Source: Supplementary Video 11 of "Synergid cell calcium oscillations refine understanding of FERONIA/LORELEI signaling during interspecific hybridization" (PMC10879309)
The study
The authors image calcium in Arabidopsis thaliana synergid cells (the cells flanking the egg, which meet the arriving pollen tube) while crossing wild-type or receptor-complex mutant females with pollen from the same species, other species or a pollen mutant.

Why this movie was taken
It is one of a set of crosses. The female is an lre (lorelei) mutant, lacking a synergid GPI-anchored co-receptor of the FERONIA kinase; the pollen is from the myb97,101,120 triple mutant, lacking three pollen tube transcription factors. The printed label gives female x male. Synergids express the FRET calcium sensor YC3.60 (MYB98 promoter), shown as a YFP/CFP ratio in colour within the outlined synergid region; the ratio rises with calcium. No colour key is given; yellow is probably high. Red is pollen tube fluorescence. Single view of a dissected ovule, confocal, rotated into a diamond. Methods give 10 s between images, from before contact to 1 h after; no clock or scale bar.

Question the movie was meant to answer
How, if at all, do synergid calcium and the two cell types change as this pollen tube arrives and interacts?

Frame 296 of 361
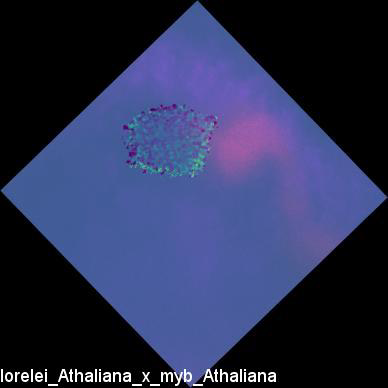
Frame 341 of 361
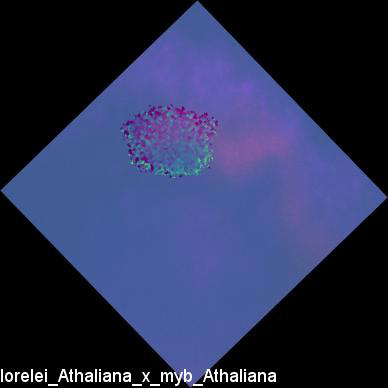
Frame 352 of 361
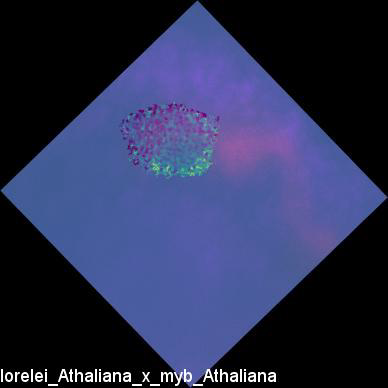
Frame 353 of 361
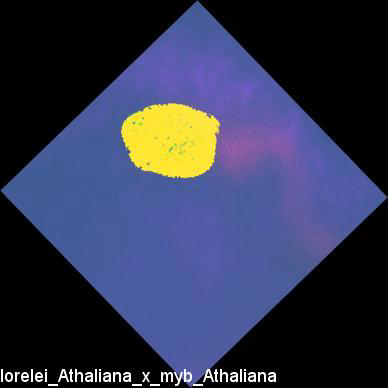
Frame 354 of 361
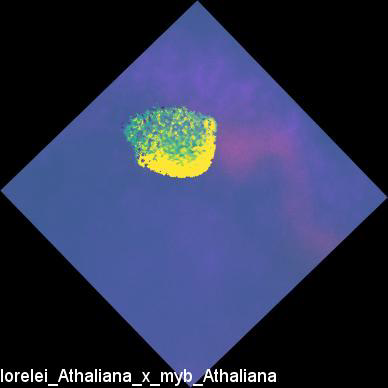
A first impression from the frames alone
Tube fluorescence spreads slowly over one synergid half while the tip outside dims: invasion or slow discharge. Seen: tube-like fluorescence appears at the nearer corner, then fills the tube-side half over several minutes. Over the same time the tip outside the micropylar face becomes fainter. The label looks diffuse, shaped like the half-region and not like a narrow tube, and no sharp bridge joins it to the tip. Established: tubes can overgrow inside the female gametophyte in either mutant. Inference: this may be overgrowth into or over the cell, but a slow leak of tube cytoplasm into that synergid would also give a diffuse fill and a dimming source. Slow discharge in place of explosive rupture would be an unusual outcome. Low-ratio display colours add to the darkening of this half, so the raw tube channel is needed.

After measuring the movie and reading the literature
Late tube signal crosses half the synergid region
In one movie, red signal from a mutant pollen tube that had sat at the edge of the synergid region for about 47 minutes moved over or into half of that region in about six minutes, without the sudden emptying seen in a normal cross; most likely it is tube growth, but slow leakage is not excluded.

The first reader saw tube-like colour creep across half of the synergid region while the tip outside dimmed, and offered overgrowth or slow discharge. The colour is real tube signal; choosing between the two is only partly possible from this single-plane movie, with one event in one movie of this cross.

What is seen. After the ratio colour is removed, a red band enters the upper corner from about frame 284-288, having crept only about 10 pixels in the previous 47 minutes. It runs along the upper half and reaches the far end. Upper-half signal goes from 6.1 to 25.2 between frames 280 and 340; the lower half rises less, 7.9 to 14.4.

For growth. The upper front is near linear at 1.4-1.5 pixels per frame. A true burst, caught by the same measures in wild type x wild type, emptied about 60% of the tube swelling in one frame, and the sensor area shrank 43% within six. Here there is no such step, even at the frame-353 calcium flash, and the sensor region persists. In lre x wild type a finger-shaped front, more plainly a tube, enters at the same corner and runs along the same edge.

Against. This front is two to three times faster than that finger and four to five times faster than the one approaching tube I could track, though pixel sizes may differ. It does not dent the sensor outline, as tubes do in lre x wild type and fer x myb. The lower core brightens from 2.2 to 10.6, the edge broadens until frame 314, and in the lowest rows a diffusive course fits as well. The tube outside stays brighter than the cell, so a leak down a gradient is possible. Total red is not conserved, and brightness shifted at frames 244-260.

I favour late overgrowth at 65%, slow discharge at 22% and focus change at 10%. Cause, membrane integrity and depth are untested.

Diffuse half-filling appears in none of five other movies; tube signal advances into the outline in two of five, one of two other lre crosses.

The paper says these tubes keep growing without bursting, but plots calcium ratio only. Overgrowth in lre synergids (PMC9909283) and by myb tubes (PMC3836714) is published. What remains is one time course of entry in lre x myb: a modest new case of a known failure.

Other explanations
1. Slow leak or plug-like discharge into the upper synergid: about 0.22. For: diffuse band shaped like a half, no denting, source always brighter than the cell, lower core rising, fast front, tip dimming. Against: near-linear upper front, no step, sensor region kept, net loss outside exceeds gain inside. Linear pressure-driven flow cannot be excluded.

2. Focus or position change revealing an existing tube: about 0.10. For: tip 52 to 81 and background blue 17 to 22 between frames 240 and 260; tip partly recovers after 345. Against: that change precedes the front by about 25-30 frames, background is steady at 280 and 300 (20.7, 21.0), and the front then crosses about 60 px while the outline stays nearly fixed.

3. Colour-map artefact: about 0.02. Excess red is computed after removing the map. The authors subtract pollen fluorescence from the synergid channels, so low ratio in this half may follow from the red, but the ratio test is mixed: red-high areas change by -0.026 at 350 but +0.09 at 320, red-low +0.011 and +0.033.

About 0.01 is left for other causes.

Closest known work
PMC9909283 (opened at passages), nearest: tubes overgrow in synergid cells of lre-4 ovules 12-18 h after pollination, "as reported previously", with coiling tubes (n = 21). Same: lre, undischarged overgrowth in synergids. Differs: marker pollen without myb mutations, late time points, no entry kinetics or synergid sensor in the passages read.
PMC3836714 (opened at passages): about 60% of myb97 myb101 myb120 tubes overgrow in embryo sacs at 48 h. Same pollen genotype; not in lre ovules.
PMC8622735 (review, opened at passages): fer and lre tubes coil within the synergid without bursting.
PMC4412406 (search abstract only): turan and evan overgrowth without rupture.
Left as new: the time course of one entry event in lre x myb with the synergid sensor recorded. Slow discharge in place of burst was not found in the searches.

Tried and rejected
Ratio colour as source of red: rejected. First region boxes sat too low and were replaced by outline halves. Conservation test inconclusive. Inside-brighter-than-outside argument withdrawn. Constant edge width claim narrowed: it broadens to frame 314. Automatic fer x myb tip speed failed; replaced by wild type x myb and lre x wild type speeds, which went against simple growth. A wild-type ratio-noise box missed the cell. The earlier statement that no other lre movie shows clear entry was wrong and is corrected. Red during the yellow flash is not interpretable.

